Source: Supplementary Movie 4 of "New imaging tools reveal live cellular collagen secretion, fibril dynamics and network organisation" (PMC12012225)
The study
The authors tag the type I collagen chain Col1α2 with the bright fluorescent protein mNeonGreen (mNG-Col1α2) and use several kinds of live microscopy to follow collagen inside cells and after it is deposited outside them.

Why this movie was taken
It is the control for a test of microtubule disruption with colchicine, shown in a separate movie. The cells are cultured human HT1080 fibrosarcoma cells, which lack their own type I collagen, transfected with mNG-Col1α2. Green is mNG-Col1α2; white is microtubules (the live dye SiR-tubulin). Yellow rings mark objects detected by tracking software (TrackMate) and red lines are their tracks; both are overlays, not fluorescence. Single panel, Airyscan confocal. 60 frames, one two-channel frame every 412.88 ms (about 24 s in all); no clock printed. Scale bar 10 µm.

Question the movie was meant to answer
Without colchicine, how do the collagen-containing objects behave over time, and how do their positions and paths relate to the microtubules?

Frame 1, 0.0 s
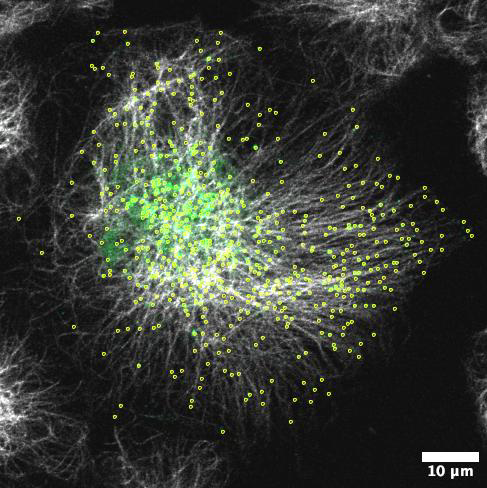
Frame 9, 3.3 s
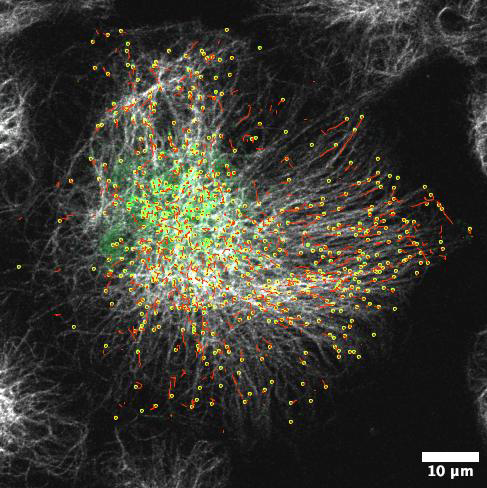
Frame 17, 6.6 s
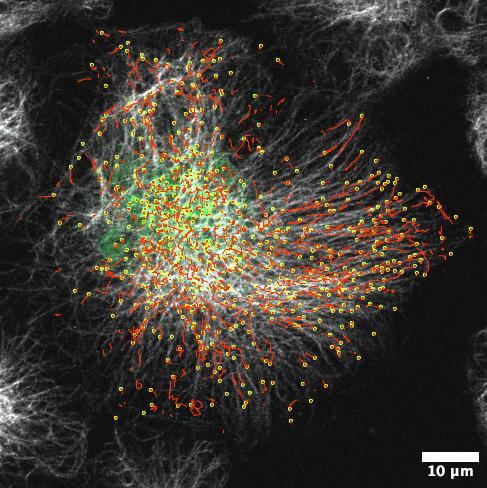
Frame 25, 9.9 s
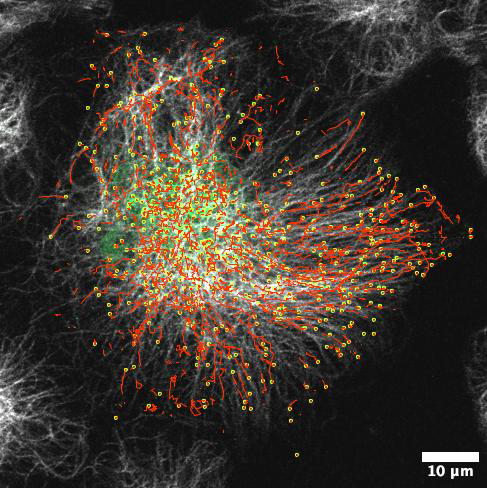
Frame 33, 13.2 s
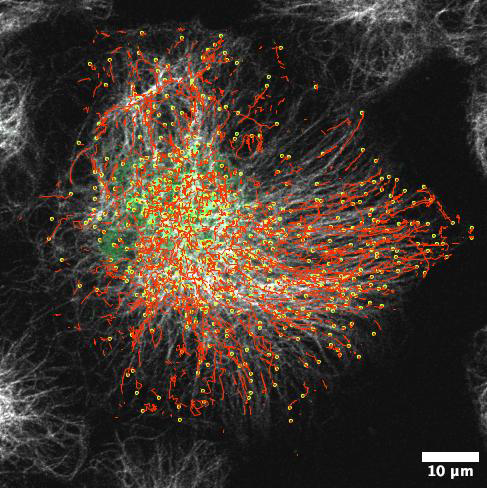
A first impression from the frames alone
Two objects converge on one peripheral site, and neighbouring stops last about 18 s beside intact microtubules. Two flank objects run outward, end within about 1 µm of each other by frame 17, and one detection then remains there. Two flank sites stay occupied to the end. A nearby microtubule is therefore not enough to keep cargo moving. Inference: a cortical capture site, perhaps a pre-fusion docking spot (ELKS/exocyst-like), or simply the physical end of the track. The drop from two detections to one could be merging, overlap, or loss from focus.

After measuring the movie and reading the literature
Collagen carriers park near the cell edge
Two collagen-carrying vesicles run outward and end at one spot near the cell edge, where one marker stays until filming ends; the source paper already reports such stops before secretion, and such meetings are no commoner than chance.

Collagen leaves the Golgi region in carriers that run along microtubules. Do two carriers ending at one edge spot, and long stops beside intact filaments, reveal a special capture site?

The event is real in the overlay, at 1 site in one cell. A ring runs out and is nearly still by frame 6. A second follows the same path to about 1 µm away at frame 15, and from frame 16 one ring is found. It stays to frame 60. The first had been parked about 4 s, so this is a carrier joining a parked one. A neighbouring site is held from frame 18 to the end, about 17 s; a third only 6-7 s.

Docking, fusion and doubling of cargo are untested: there is no membrane marker and the green signal is hidden by overlay and compression.

The hotspot idea was tested by counting tracks that end beside occupied sites. A corrected scan that does catch site A gives 16 events at 47 sites, against 19.7 +/- 4.5 for matched track ends (1.5 µm limit), and 18 against 33.0 +/- 6.1 at 1.8 µm; at 1.2 µm, which misses site A, 10 against 12.6 +/- 3.3. Movie 1, without overlay, gives 8 against 5.6 +/- 2.7 and 15 against 13.8 +/- 3.6, with 22% and 42% of shuffles reaching the observed count. There is no excess, though 24-33 s is short for repeat arrivals.

The track-end idea is mixed. Tubulin falls outward at both named sites, but not at the third, and over 47 parked sites the drop is like that at 209 moving carriers. So a visible filament is often present beside parked carriers, as the first reader said; whether it is usable is unknown. Parked spots in Movie 1 are not enriched near the edge, which also counts against a purely cortical explanation.

Stops recur in two other untreated movies, in HT1080 and Saos-2 cells. With colchicine about half the long tracks never move, and run-then-stop tracks are 2 of 59 against 33 of 438 here; with so few tracks this is a weak contrast for stops.

The source paper reports the main behaviour: carriers stop 33.4 s on average, n = 14, before bursting, with bursts clustered at the periphery, and suggests capture and docking. Marker studies show Rab6 carriers immobilising at cortical ELKS/LL5beta sites and collagen X secreted at hotspots. What is left as new is one two-carrier meeting, at chance level. Ordinary pre-secretion parking is the best reading, about 60%.

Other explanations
1. Physical end of track. Partly for: at A and B tubulin falls outward, 40 to 26 and 43 to 24. Against as a general rule: the third site does not drop, and parked sites as a group still have tubulin outward (38.8 against about 17 background) with a drop like that of moving carriers. About 45% for A and B, can coexist with docking. This group result fits the first reader's point that a nearby microtubule does not ensure motion, though moving and parked groups lie at different radii (26.5 and 32.6 µm) and polarity is unseen.
2. Chance meeting on a shared path (about 80% for 'two at one site'). See full report for nulls; no excess in any of 5 settings.
3. ELKS/exocyst-like hotspot holding two carriers (about 8%). No marker, no excess.
4. Carrier-carrier fusion (about 5%). Needs additive signal; halo 9.2, 4.9, 11.8 in f6-14, f17-25, f26-35 shows no step, and is not informative.
5. Second carrier left focus or fused with the membrane at f16 (about 15%). Not testable.
6. Background specks or tracker noise (under 5%). Against: smooth run-ins.

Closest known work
Nearest: PMC12012225 (source, opened): same cargo and cells, edge stop and similar dwell. Left as new: only the single two-carrier meeting.
PMC5399970 (review, passages opened): Rab6A vesicles immobilise and fuse at cortical LL5beta sites near focal adhesions; ELKS loss leaves vesicles accumulating at the edge. Same behaviour with markers, different cargo.
PMC6605799 (passages opened): collagen X and other cargos reach secretion hotspots near focal adhesions along microtubules, RAB6/ELKS docking. Hotspots measured directly, in HeLa.
PMC7710357 (passages opened): kinesins take Rab6 vesicles towards plus ends; exocytosis favours cortical attachment sites.
PMC6070338 (listing only): Rab6 carriers to focal adhesions.

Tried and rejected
Hotspot test, first version: missed site A itself, because drift put the incoming end 1.27 µm from the site median and the limit was 1.2 µm. Rerun at 1.5 and 1.8 µm, where site A is caught, with a null built from other tracks' end points at the same radius: still no excess. Doubling of green at the site: unreadable. Movie 1 brightness addition over 6 events is inconsistent: 1331 to 1655 (incoming 688), 570 to 1140 (460), 266 to 648 (1020), 591 to 697 (359), 1048 to 866 (641), one with no 'before' value; montages of three show neighbours rather than clean mergers. Edge enrichment of parked spots in Movie 1: none. Filament-end rule over 47 sites: not specific to parked sites. Loss of site A after f49: detector failure.

